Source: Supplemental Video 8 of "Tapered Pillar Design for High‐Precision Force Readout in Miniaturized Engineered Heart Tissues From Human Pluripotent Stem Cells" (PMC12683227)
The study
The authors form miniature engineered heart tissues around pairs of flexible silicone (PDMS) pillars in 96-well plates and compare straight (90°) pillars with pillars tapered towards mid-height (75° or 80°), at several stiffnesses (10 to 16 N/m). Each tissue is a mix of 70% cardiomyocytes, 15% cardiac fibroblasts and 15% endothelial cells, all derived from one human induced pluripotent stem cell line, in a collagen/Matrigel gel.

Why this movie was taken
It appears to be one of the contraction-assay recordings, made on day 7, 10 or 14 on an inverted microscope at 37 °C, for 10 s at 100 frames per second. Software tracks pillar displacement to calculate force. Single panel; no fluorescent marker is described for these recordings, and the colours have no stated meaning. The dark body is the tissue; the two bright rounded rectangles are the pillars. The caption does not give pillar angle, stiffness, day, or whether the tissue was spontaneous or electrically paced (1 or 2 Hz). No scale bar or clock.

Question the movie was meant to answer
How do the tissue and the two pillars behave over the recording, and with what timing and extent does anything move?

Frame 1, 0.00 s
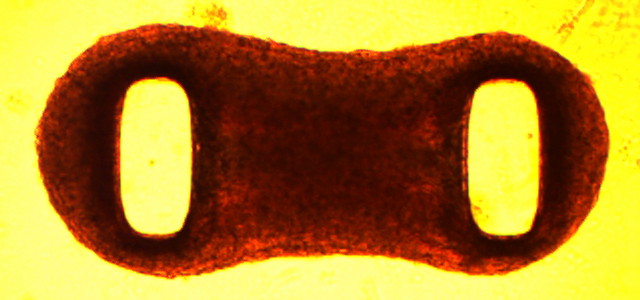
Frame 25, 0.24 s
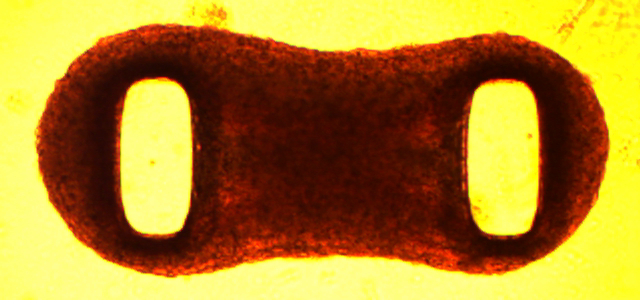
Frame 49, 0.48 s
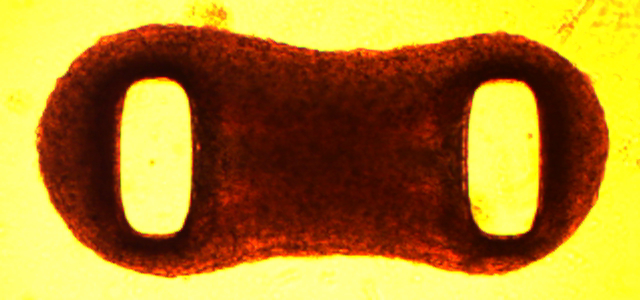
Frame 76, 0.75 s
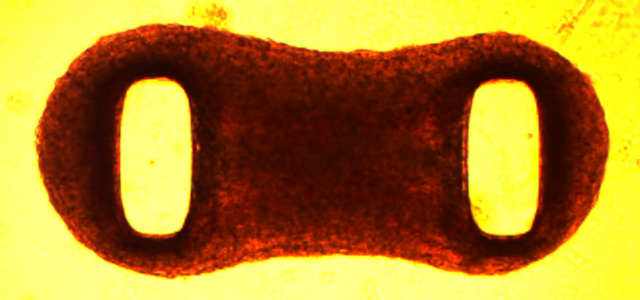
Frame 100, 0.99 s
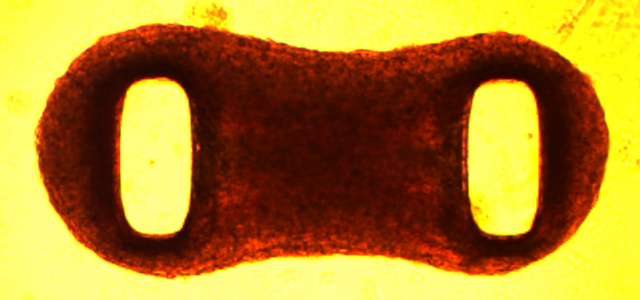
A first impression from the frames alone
The sideways swing reverses between rise and release, as if one flank of the bridge switches on and off slightly before the other. Frames and notes: at each onset the middle of the bridge shifts about 0.3% of its width toward one side within about 0.05 s, before most of the pillar travel, and swings slightly to the opposite side during relaxation. In the kymograph the sampled margin steps outward just before the tissue texture inside it changes, and returns before that texture does, in every beat. Inference: fixed off-axis muscle or a tilt alone should give a sideways bow that follows force with a single sign. A swing positive on the rise and negative on the fall looks like the difference between two similar twitches with a small delay. The free margins are concave, so a flank that shortens first should straighten and push its own margin outward, which is the direction seen. Activation crossing the bridge from one flank, perhaps from a pacing electrode or a fixed pacemaker site, would fit. Viscoelastic lag combined with off-axis muscle remains possible.

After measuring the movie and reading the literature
Heart tissue sways sideways before pulling its pillars
In every beat that could be analysed, this lab-grown heart tissue shifted about half a pixel to one side before its pillars had moved much and then swung to the other side, but the movies cannot show whether one flank is switched on first.

The tests that would settle the cause, electrical mapping or moving the electrodes, cannot be run on these movies, and the mechanical timing test that can be run came out mixed: swing direction matches the half of the bridge with the earlier 50% time in 3 of 6 movies, opposes it in 2 and has no clear match in 1.

The motion itself is real. In V8 the middle of the bridge shifts 0.61 px toward the lower margin while pillar deflection is 20% of its peak, then moves to the opposite side (-0.32 px at the margins, -0.72 px in the interior). Each phase appears in 9 of 9 analysable beats, against a diastolic scatter of 0.003 px. Pillars and debris do not follow it. Bridge and both lobes go together in 9 of 9 beats, so this is a swing of the whole tissue.

It differs from the first description in two ways. It reverses 70-95 ms after the trigger, well before force peaks at 185 ms, so it is not plus on the rise and minus on the fall. And margins and interior start together within the time resolution, although the lower margin returns earlier.

A clear early swing appears in 3 of 5 other movies (V7, V3, V5), a strong reversal only in V5, where direction is opposite. V1 has a weak dip and V6 no reversal.

The lower halves of both V8 lobes shorten while the upper halves stretch, then the roles exchange, much like early shortening and rebound stretch in dyssynchronous ventricles (PMC10716988). The lower half of the bridge also reaches half-shortening and releases 10 ms earlier, but that is under one sampled frame interval, both halves reach 15% together, and the outermost upper strip starts before the lower. No wave crosses the bridge, and fitted delays from 3 to 60 ms are equally good. Lobe strain also partly follows from lobe displacement. Out-of-step sides remain the leading reading for V8, but unequal twitch shape, load-dependent bowing, viscous lag and out-of-plane bending are all open. Pacing is near certain from the rhythm; an electrode cause is untested.

The source paper measures pillar displacement only; none of its figures viewed, 1 to 6 or Supplemental 2 and 3, shows sideways motion. Lateral deformation and asynchrony in such tissues are known (PMC13492994). What is left as new is the early, reversing time course, seen strongly in two of six tissues.

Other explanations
1. Same activation time, different twitch speed, strength or duration on the two sides: a sub-case of the best reading, about 25%. For: equal 15% times, opposite shift already present at force peak. Nothing excludes it.
2. Delayed activation from one flank, from electrode or conduction (the first reader's idea): the other sub-case, about 20%. For: near-exact 1 Hz rhythm, two electrodes and bipolar 10 ms pulses, V5 opposite in direction. Against: equal 15% times, 3 of 6 direction test, no wave; at about 39 cm/s (PMC13710728) crossing about 0.4 mm (size inferred from figure scale bars) takes about 1 ms.
3. Changing geometry during shortening, such as uneven attachment or alignment giving a bow whose sign changes with load, without asynchrony: about 25%. For: the direction test fails in V7 and V3. Strain gradient and bridge bending are only partly related in V8 (correlation 0.64), so simple two-layer bending does not explain it either.
4. Viscoelastic lag with off-axis muscle: about 15%. A force-plus-derivative mix explains 73% in V8. Not excluded.
5. Out-of-plane bending or tilt seen in projection: about 10%; untestable in one focal plane.
6. One-signed off-axis muscle following force: rejected in V8 and V5 (zero crossing before force peak); may suffice for V6.
7. Stage shake, fluid kick or tracking noise: under 5%. Pillars and debris stay still and the motion lasts over 100 ms.

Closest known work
Nearest: PMC13492994 (opened, passages). Same: pillar-held hiPSC cardiac microbundles in brightfield, full-field displacement, asynchrony metrics, lateral deformation as second principal mode. Differs: modes taken at peak contraction; passages read do not describe an early sideways swing that reverses before force peak with both lobes moving along. That time course is what is left as new, in V8 and, with opposite direction, V5.
PMC10965069 (opened, passages): subdomain strain over time, heterogeneous and not always synchronous contraction; no side-to-side swing in passages read.
PMC10716988 (opened, passages): early shortening then rebound stretch in dyssynchronous ventricles. Similar strain seesaw; differs in organ and in having known activation delays.
PMC13710728 (opened, passages): optical mapping of paced EHTs, near-synchronous longitudinal capture, CV about 39 cm/s; no swing in passages read.
Seen in search only: PMC6895104, PMC4512705.

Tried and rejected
Strain-onset maps: patchy, no wave across the bridge. Two-twitch fit: delay not identifiable. Pure force-derivative rule: fails at force peak. Upper versus lower bridge-half timing against swing direction: agrees in 3 of 6, opposes in 2, no clear difference in 1. Two-layer bending (strain gradient versus bridge curvature): correlations 0.64 V8, 0.57 V7, -0.99 V6, 0.87 V5, 0.00 V3, 0.98 V1, so no general rule. Stage and debris motion: too small. One batch gave no output and was redone.

